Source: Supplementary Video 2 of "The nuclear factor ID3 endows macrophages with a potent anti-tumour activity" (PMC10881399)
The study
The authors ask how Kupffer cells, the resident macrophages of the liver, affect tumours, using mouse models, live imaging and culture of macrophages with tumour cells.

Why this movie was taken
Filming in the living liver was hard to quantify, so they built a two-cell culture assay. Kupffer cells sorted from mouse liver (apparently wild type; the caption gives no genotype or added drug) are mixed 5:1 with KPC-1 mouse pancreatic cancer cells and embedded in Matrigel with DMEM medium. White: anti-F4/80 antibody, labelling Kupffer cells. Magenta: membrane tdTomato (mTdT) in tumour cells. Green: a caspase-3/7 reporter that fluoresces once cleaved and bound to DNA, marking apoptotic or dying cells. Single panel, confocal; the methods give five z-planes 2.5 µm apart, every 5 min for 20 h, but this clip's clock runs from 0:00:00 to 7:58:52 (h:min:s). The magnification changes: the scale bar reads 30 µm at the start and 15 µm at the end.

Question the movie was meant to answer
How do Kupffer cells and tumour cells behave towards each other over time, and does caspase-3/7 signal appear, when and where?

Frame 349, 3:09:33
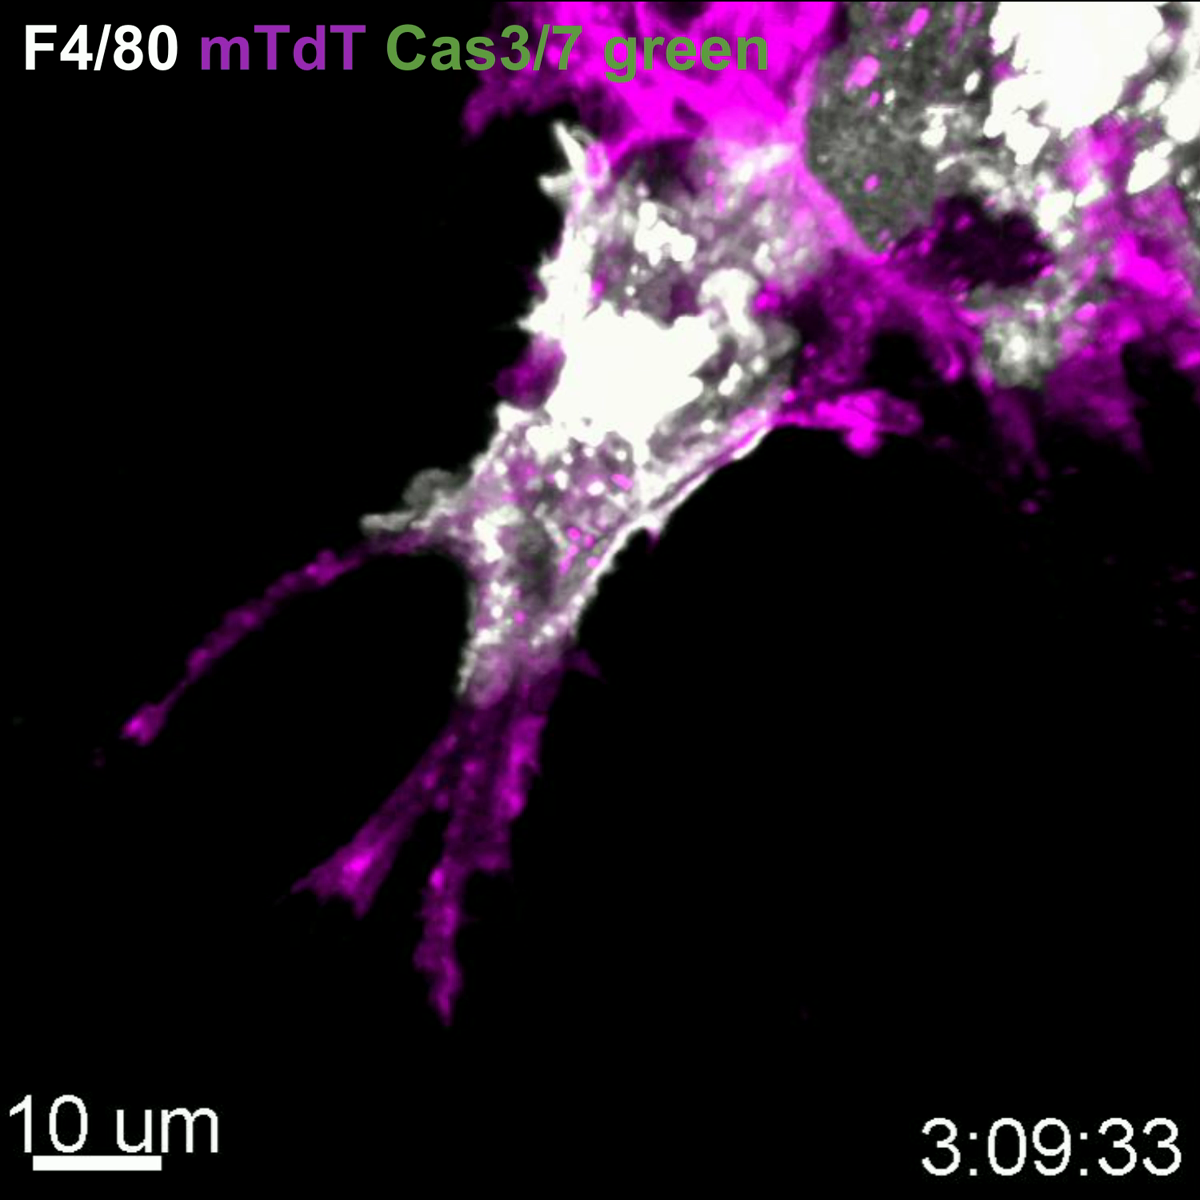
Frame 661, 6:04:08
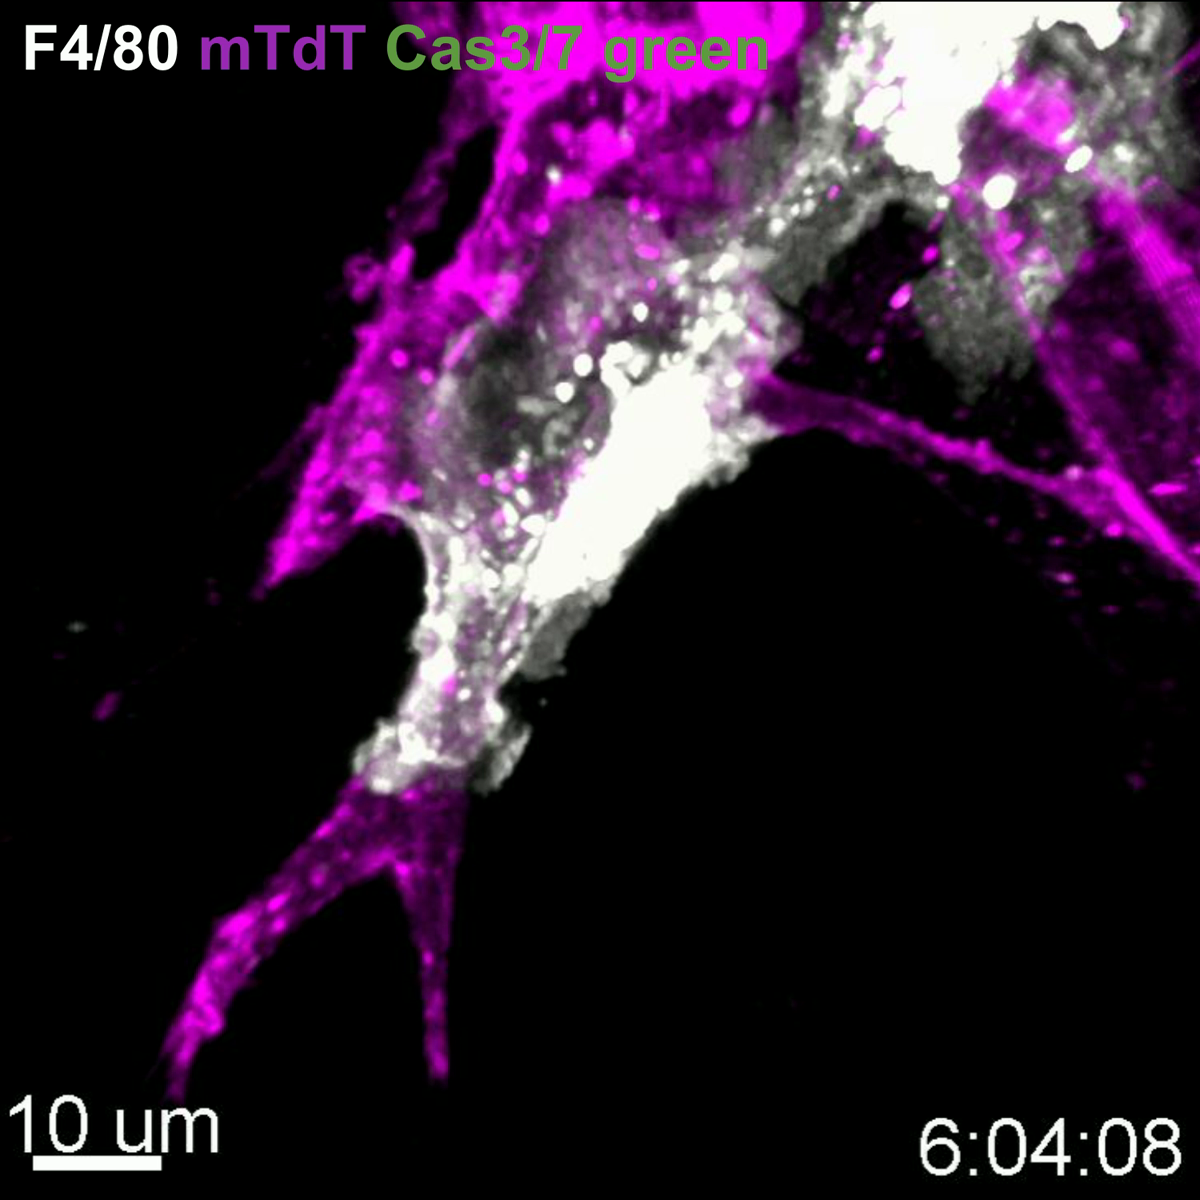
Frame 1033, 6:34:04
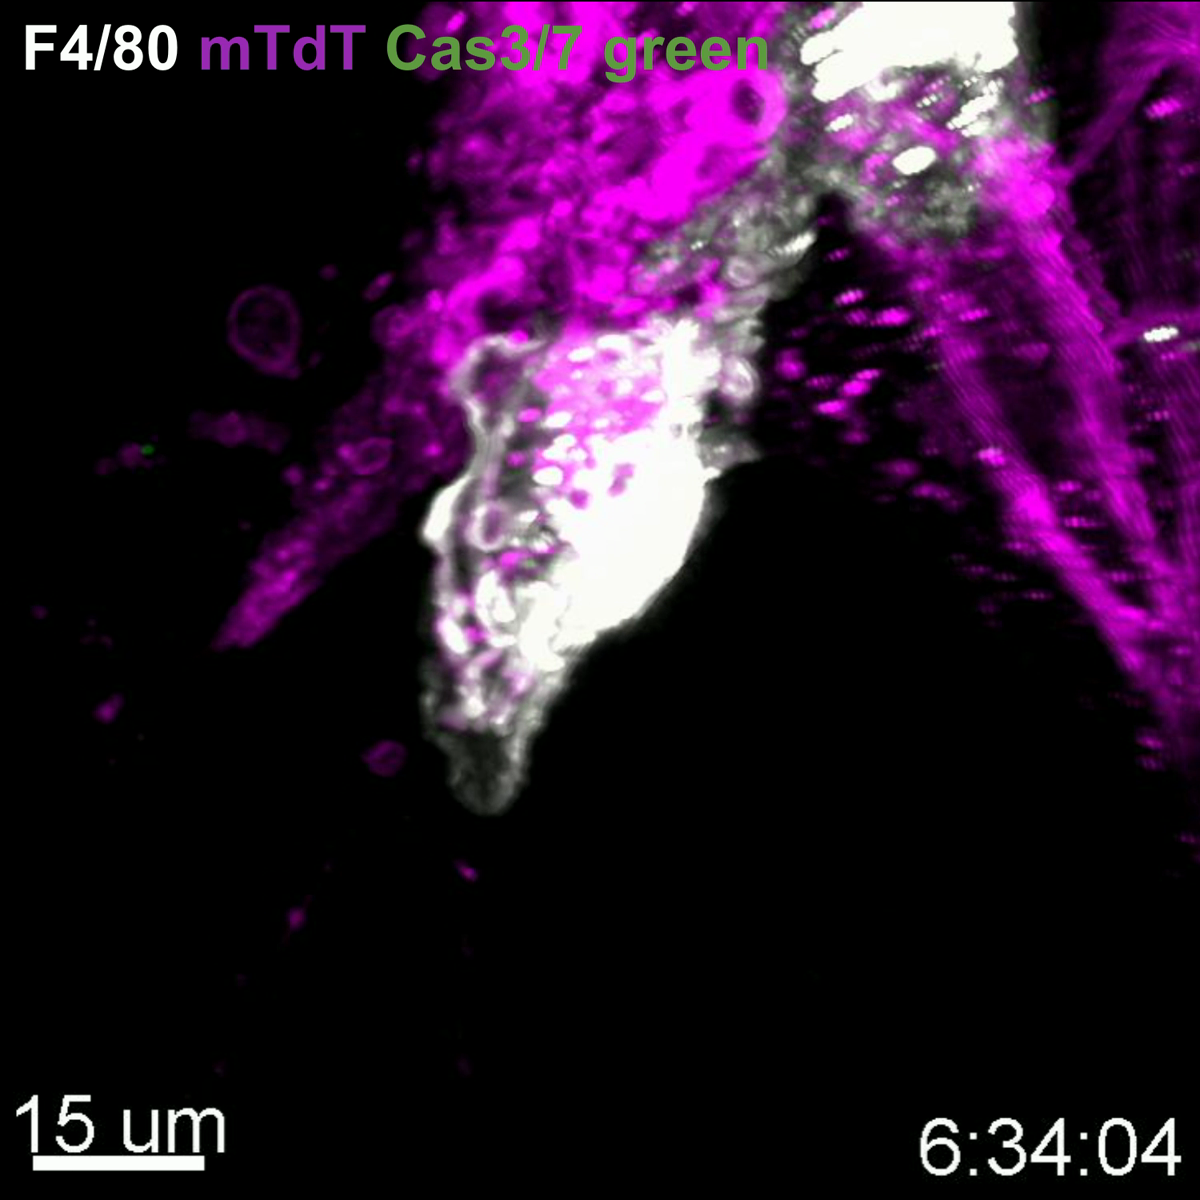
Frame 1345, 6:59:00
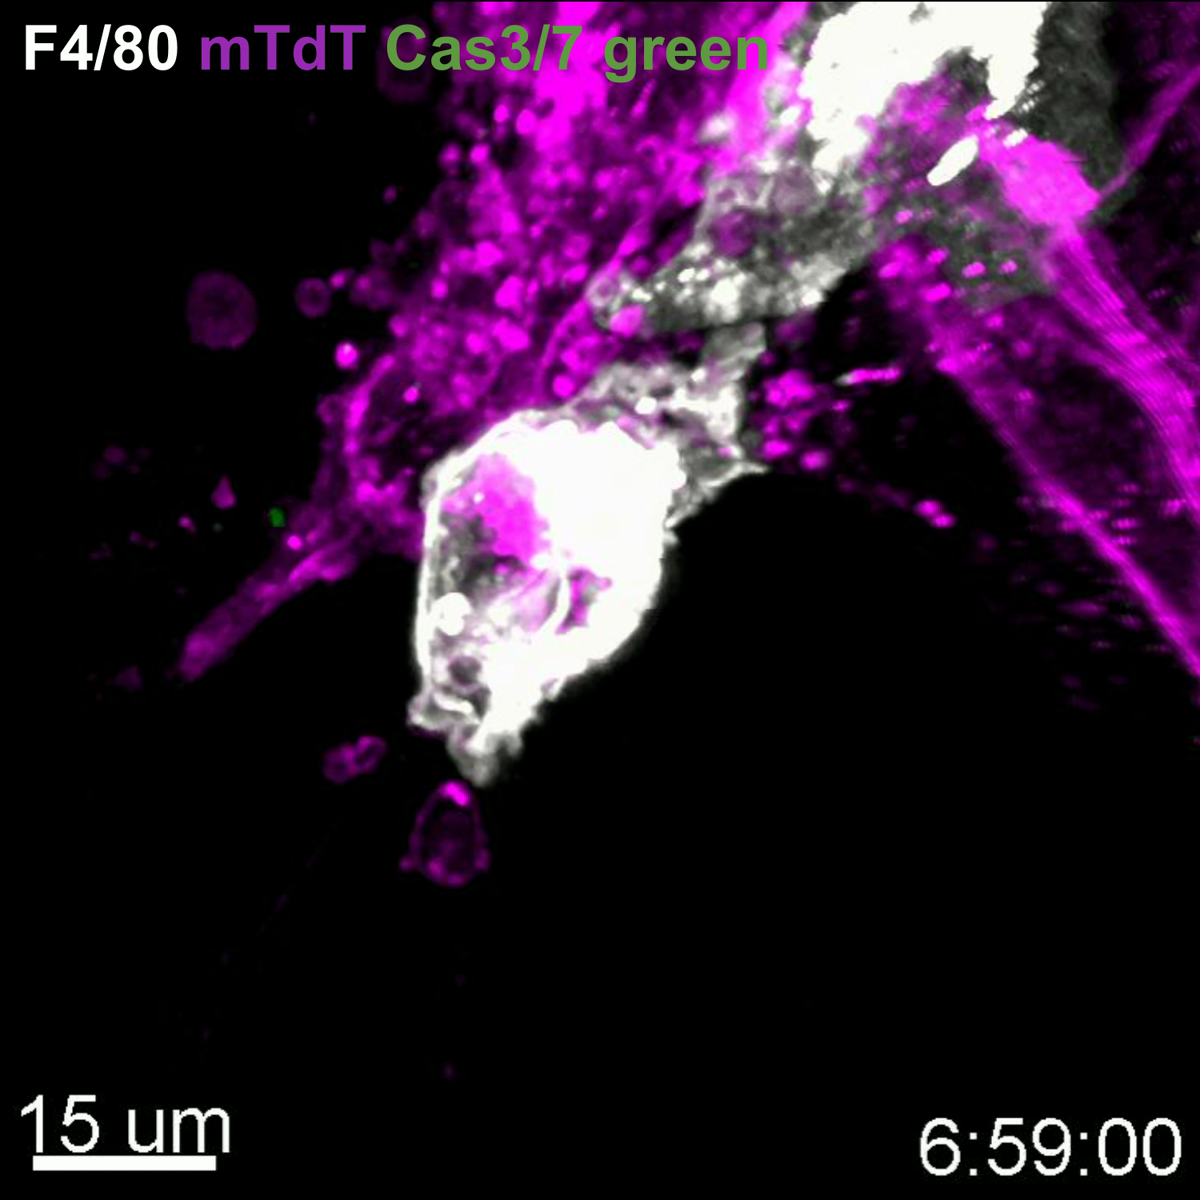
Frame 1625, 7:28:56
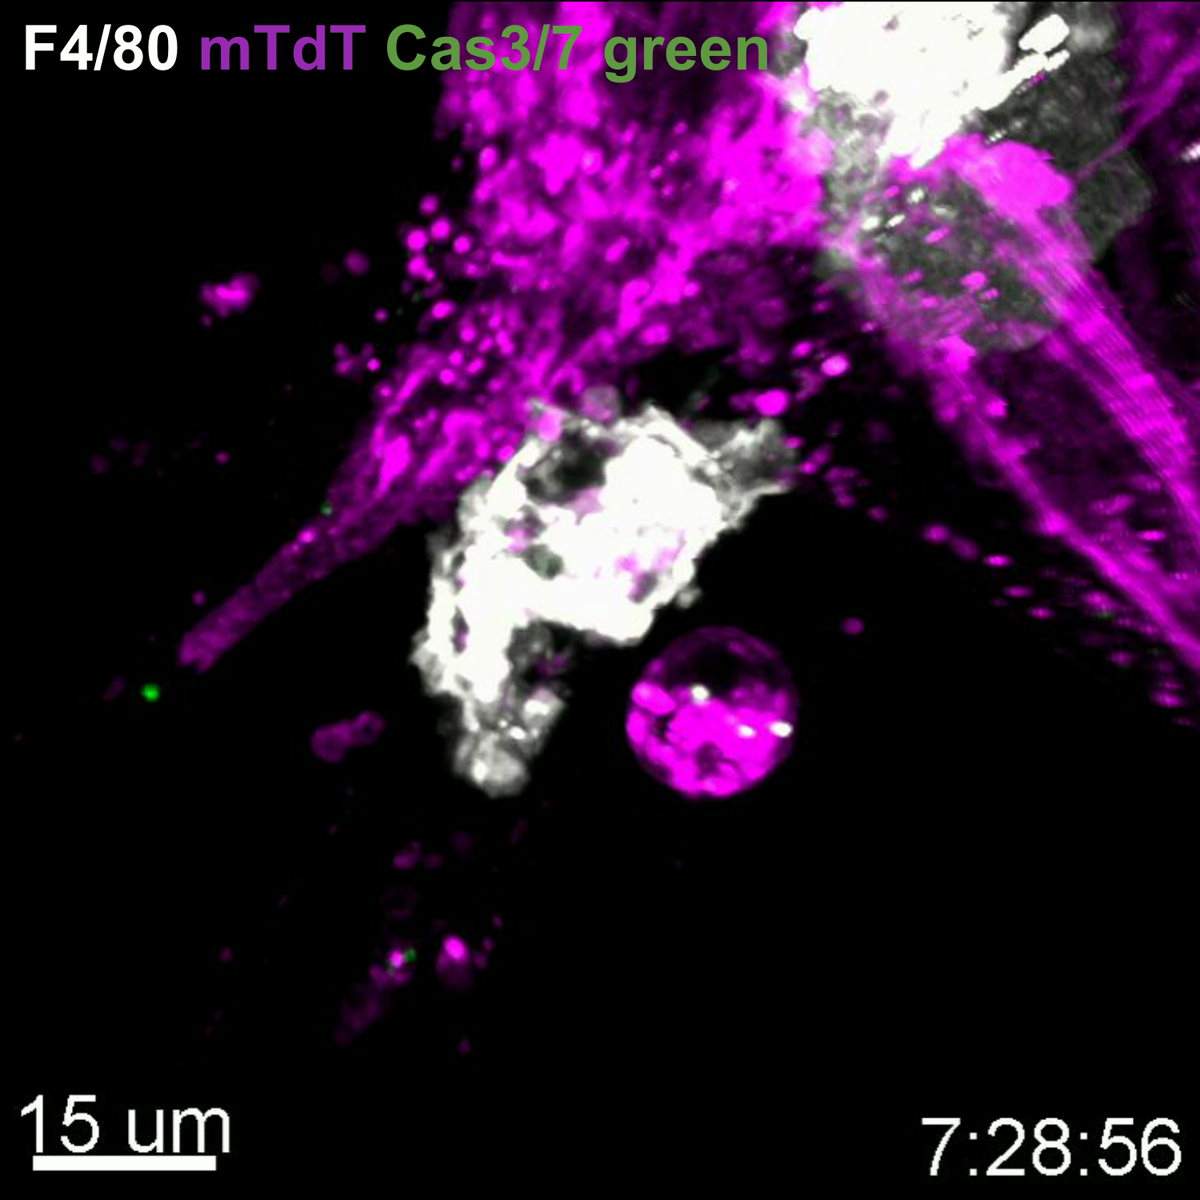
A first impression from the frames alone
Two Kupffer cells are linked by an F4/80-positive bridge through collapse and uptake, and the link is gone soon after the release. Seen: at 5:39:12 the small Kupffer cell points a tapered arm at the dim sheet of the large one. From 6:04:08 to 6:59:00 an F4/80-positive strip joins them. At 7:18:58 they are clearly separate. The target collapses at 6:09-6:19, and cargo is released at 7:04-7:09. My notes treated this as one macrophage acting alone. Inference: the second cell may take part, by pulling, supplying membrane, signalling or holding the cargo. Their dim sheets were already close at about 3:29-4:09, so contact alone is not sufficient. One event cannot separate cooperation from coincidence.

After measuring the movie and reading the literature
Touching liver macrophages: teamwork not shown
In one filmed event, a second liver macrophage appears to touch the one swallowing a tumour cell and they part as cargo comes out, but they had already seemed joined for about three hours and the film cannot show whether they work together.

The question is whether a second Kupffer cell, joined to the first by an F4/80-positive bridge, helps in taking up a tumour cell. The tests that would decide this cannot be run: the movie is a projection in one macrophage colour, with one event and no unlinked comparison. I can say when the two cells look joined, and no more.

Up to 2:39 the cells are joined in 1 of 27 states, though the large cell is partly out of view early on. Around 2:50 they are joined in 2 of 5, and from 3:09 to 6:59 in 47 of 47. The caption puts engulfment at 6:04 to 6:19, so the link is about three hours older than the reader thought. It is lost in the frame of the main release, 7:04 (0 of 3 to 7:13, 0 of 9 from 7:18).

Some measurements favour a role. The link was at or near its widest at 6:04, just before collapse, and it held through all of uptake. Others do not: its brightness did not rise, and its width halved as collapse began. The strip is as dim as the large cell's sheet, not saturated like the small cell, so I infer that it is the large cell's arm. A dark seam at 6:44 to 6:59 hints at two abutting edges, though the threshold test still scores them as linked.

Another measurement offers a passive cause for the change of shape. Between 6:04 and 6:09 the target's protrusions withdrew, adjoining tumour membrane brightened, and the large cell's lower lobe shrank by more than half. All three steps exceed any of 61 earlier ones, while a strand to the right stayed steady. The adjoining membrane may belong to the target itself, so I claim synchrony, not cause.

In the one other movie, looked at by eye, Kupffer cells crowd a tumour cell without a resolvable bridge. The paper describes this event as one Kupffer cell's work. Fig. 2g prints it with the second cell in view but unmarked. Extended Data Fig. 4b shows another uptake with no evident partner in a small crop. The later uses of the assay are plots that do not separate single from paired macrophages.

Ordinary contact between crowded macrophages is the likeliest reading, about 70%. Cooperation, at about 10%, is neither shown nor excluded. Left as new is the timing and width of one contact.

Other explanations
1. Cooperation (pulling, membrane supply, holding cargo), about 10%. For: linked through collapse and uptake; strongest just before collapse; lost with release. Against: 3 h of earlier contact, no brightening, halved width as collapse begins, no cargo seen moving along the strip (by eye; vesicles were not tracked). Untested.

2. Projection overlap only, about 15%. For: projected planes, dark seam over much of the junction at 6:44-6:59. Against: the strap follows both cells' movement at 6:14-6:34. Cannot be tested without z-data.

3. Fusion or a cytoplasmic bridge, about 3%. For: thin strap at 6:14. Against: several µm wide sheet for most of the time, brightness step at the small cell, clean separation. No dye-transfer test.

4. A shared event, such as contraction or blebbing of the tumour strand, explains the change of link shape (about 40%; not exclusive of the others). For: three signals jump in one step beyond 61 earlier steps while the right strand is steady. Against: 1 event; the adjacent mTdT mass may be part of the target itself; lobe area had fluctuated by up to 7927 px before.

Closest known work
Nearest: PMC10881399 (the source, opened in part). Same: the event and, unmarked, the neighbouring cell's contact in Fig. 2g. What is left: only the timing and width of that contact, with no shown function.

PMC5048169 (keyword search inside, no match for two, several or adjacent KCs): KCs phagocytose antibody-coated B cells in vivo; no KC-KC link found by those terms.

PMC12716991 (keyword search inside): target tension decides between nibbling and engulfing; no passage found on two macrophages sharing a target.

PMC5485076 (abstract only): nanotubes pass eat-me signals from apoptotic to viable cells, not between phagocytes.

PMC9525399 (abstract only): moving KC protrusions in liver.

Ten title-and-abstract searches found no paper on linked KCs sharing one tumour cell; a weak negative. Cooperative macrophage phagocytosis of tumours is known to me from memory only and was not found.

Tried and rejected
Link forming just before collapse: rejected (linked from 3:09, 47 of 47).

Link brightening at collapse: rejected. Link widening during collapse: rejected; it halves, although it was widest or nearly so just before.

Field-wide focus or gain jump at 6:04-6:09: unlikely, the right strand is steady.

Channel toggling faking a loss: avoided with F4/80-on frames.

My first draft said the lobe was "barely touching" at 6:09; the width test (60 px, about 4.7 µm) contradicts that and it is withdrawn. My first draft also used only 27 earlier steps; with 61 the three jumps still exceed all, but the lobe margin is smaller.

The first run of the width test gave no output; it was repeated at one-third resolution, so widths are in 6-px steps. The test does detect separation (0 of 9 after 7:18).

